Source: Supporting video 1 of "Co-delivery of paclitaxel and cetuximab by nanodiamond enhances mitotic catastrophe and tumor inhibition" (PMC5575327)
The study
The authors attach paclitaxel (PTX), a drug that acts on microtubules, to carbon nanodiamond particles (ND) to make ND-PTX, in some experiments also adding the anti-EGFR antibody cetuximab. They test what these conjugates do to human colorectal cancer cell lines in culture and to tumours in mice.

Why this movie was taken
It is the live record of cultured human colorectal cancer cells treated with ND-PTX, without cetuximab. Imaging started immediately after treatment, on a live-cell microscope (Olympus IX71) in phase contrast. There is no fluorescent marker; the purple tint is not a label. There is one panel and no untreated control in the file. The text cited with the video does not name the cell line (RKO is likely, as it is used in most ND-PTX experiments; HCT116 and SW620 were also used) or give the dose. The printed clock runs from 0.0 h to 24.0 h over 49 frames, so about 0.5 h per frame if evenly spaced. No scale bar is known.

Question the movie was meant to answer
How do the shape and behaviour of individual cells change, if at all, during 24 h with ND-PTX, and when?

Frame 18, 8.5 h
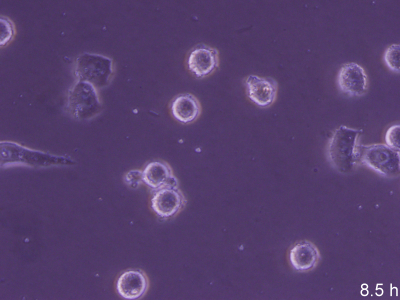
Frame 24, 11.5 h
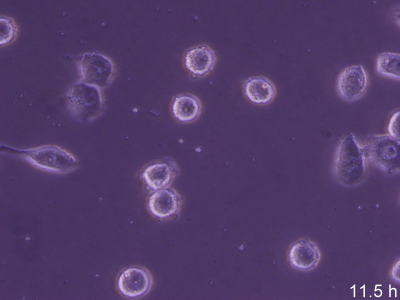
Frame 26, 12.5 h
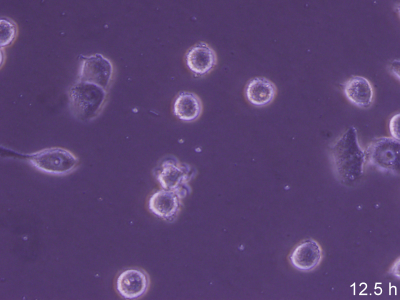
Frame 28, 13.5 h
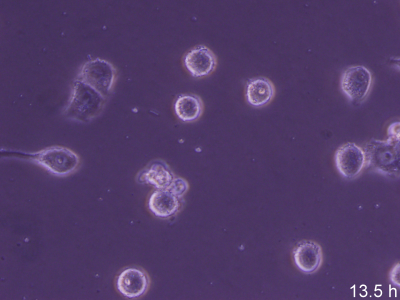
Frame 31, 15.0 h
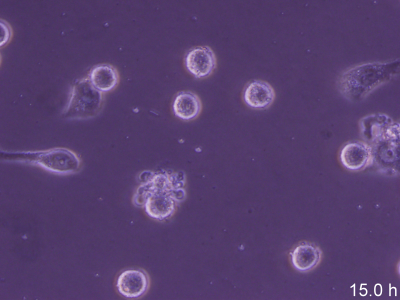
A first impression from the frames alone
One rounded cell leaves rounding, sheds small round bodies and spreads flat again. Seen: the cell is a sphere at 8.5 h and still round at 15.5 h. It is ragged and lobed by 16.0 h, leaves small rounded bodies below it at 17-18 h, and is flatter and angular by about 20 h. At 22.5-24 h it is a broad, thin cell with the pieces still nearby. The other long-rounded cells that changed shape blebbed into clusters instead. Its round phase lasted about 7.5 h, against roughly 11-14.5 h for the cells that broke up. Inference: it may have left mitosis without a normal division (slippage, or an abortive multipolar exit casting off unequal pieces) and become a possible polyploid survivor. A dying cell that flattened passively is the main alternative.

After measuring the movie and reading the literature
One drug-arrested cell splits unevenly, then flattens
In a film of colon cancer cells treated with paclitaxel on nanodiamonds, one of seven cells that rounded up early and stayed in view did not break up: after about 7.5 hours it came apart into very unequal pieces, and the biggest piece spread out flat and was still intact when filming stopped.

What is untested comes first: there is no DNA, cyclin, membrane or death marker, no control and no follow-up past 24 h, so mechanism, ploidy and survival cannot be judged here.

What is seen: seven cells rounded by about 8.5 h and could be followed to the end. Five became bleb clusters, one deformed and turned granular, and one, at the lower edge, re-spread. That cell was a smooth sphere from 8-8.5 h to 15.5 h with circularity 0.90-0.95. At 16 h it was ragged, and by 16.5 h a ruffling main body sat in a chain with a small body and a third at the frame edge. Over 8 h the main body put out protrusions, lost its halo (about 2.4 to 1.7 times background) and flattened. By hand it covers about 2.5 times its round footprint. The automated mask fails on the dim edges and does not show this growth, so the factor is approximate. A bright granule supports identity, and drift is too small to matter. The observation is confirmed.

The first reader's contrast is only partly right. One cell was round for about 2 h and still died, and another cast off a lobe before blebbing. Neither short arrest nor shedding marks survival; only re-spreading sets this cell apart.

The best reading is abnormal mitotic exit with unequal cleavage (about 60%; exit of any kind about 77%). It fits the multi-aster spindles and high mitotic index in the paper, and known ectopic furrows on exit from paclitaxel arrest (PMC5717346). Against it, the edge body may be a neighbour, the small body looks unhealthy, and a motility test did not separate live from dead cells. A dying cell that flattened stays possible (about 13%).

Figure S3 shows this same field, names RKO and 1 ug/mL, and is titled cell death. The flat cell is in its 24 h still but unmentioned, and the transition falls between stills. The text speaks only of rounding and apoptosis.

It is an expected minority fate: about 98% of RKO cells die in mitosis in free taxol (PMC5997697), and RKO 'rarely slips' (PMC4868679). Failed multipolar cleavage is described elsewhere (PMC10602348). What is left as new is one unmarked example under a nanodiamond conjugate. H2B, cyclin B1 and caspase reporters, with the cell fully in frame, would settle it.

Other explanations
1. Slippage with no cleavage, the lower bodies being an unrelated neighbour: about 17%. For: third body lies on the frame border, and volumes do not close. Against: bodies appear together and in line.
2. Dying cell that flattens passively: about 13%. For: granular texture, small body blebs, RKO viability is low at this dose by 48 h (Fig. 1c), motility test inconclusive. Against: protrusions extend and retract and flattening goes on for 8 h, and 0 of the 6 other cells flattened on breaking up or deforming.
3. Non-mitotic rounding and re-attachment: about 7%. Against: drug, duration, and field-wide rounding.
4. Tracking error, drift, splice or focus: about 3%. Against: low drift and the refractile granule.

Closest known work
Nearest: PMC5717346 (opened), review. Cells leaving mitosis in paclitaxel tend to form ectopic furrows and become micronucleated; it shows phase-contrast post-slippage U2OS cells and a PtK cell with multiple furrows. Same: abnormal cleavage on exit. Differs: free paclitaxel, other lines, nuclei resolved.
PMC5997697 (opened), RKO fates from Gascoigne and Taylor: 98% of taxol-treated RKO die in mitosis (0.1 uM, 72 h), under 5% divide. Same: line and drug class. Differs: free taxol, synchronised; unequal pieces not described in passages read.
PMC4868679 (opened): RKO 'typically undergoes DiM and rarely slips'. Same line and drug; differs in its focus on Mcl-1.
PMC10602348 (opened): multipolar division with partial cytokinesis failure; about 37% of tripolar divisions give 3 daughters. Same: multi-way or failed cleavage. Differs: MCF10A data, low dose, H2B.
PMC9960874, PMC5177773: openings only.
Left as new: one RKO example under the nanodiamond conjugate, unremarked by its authors.

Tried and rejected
- Drift, splice or brightness artefact: rejected.
- Short arrest predicts survival: rejected; a cell round for about 2 h also broke up.
- Shedding pieces marks the survivor: rejected; the right-lower cell also cast off a lobe, then blebbed.
- All other cells became bleb clusters: narrowed; the partner cell deformed, re-rounded and turned granular.
- Second slippage at the right edge (frames 18-24): undecidable at the border.
- Upper-right cell flattening at 14-15 h as a second exit: rejected as likely interphase, since it was never a smooth bright sphere before 22.5 h.
- Nuclei in the flat cell: not resolvable.
- Frame-difference motility: no separation of live from dead.
- Segmentation: no output, merged bodies, lost late edges; final area by hand.

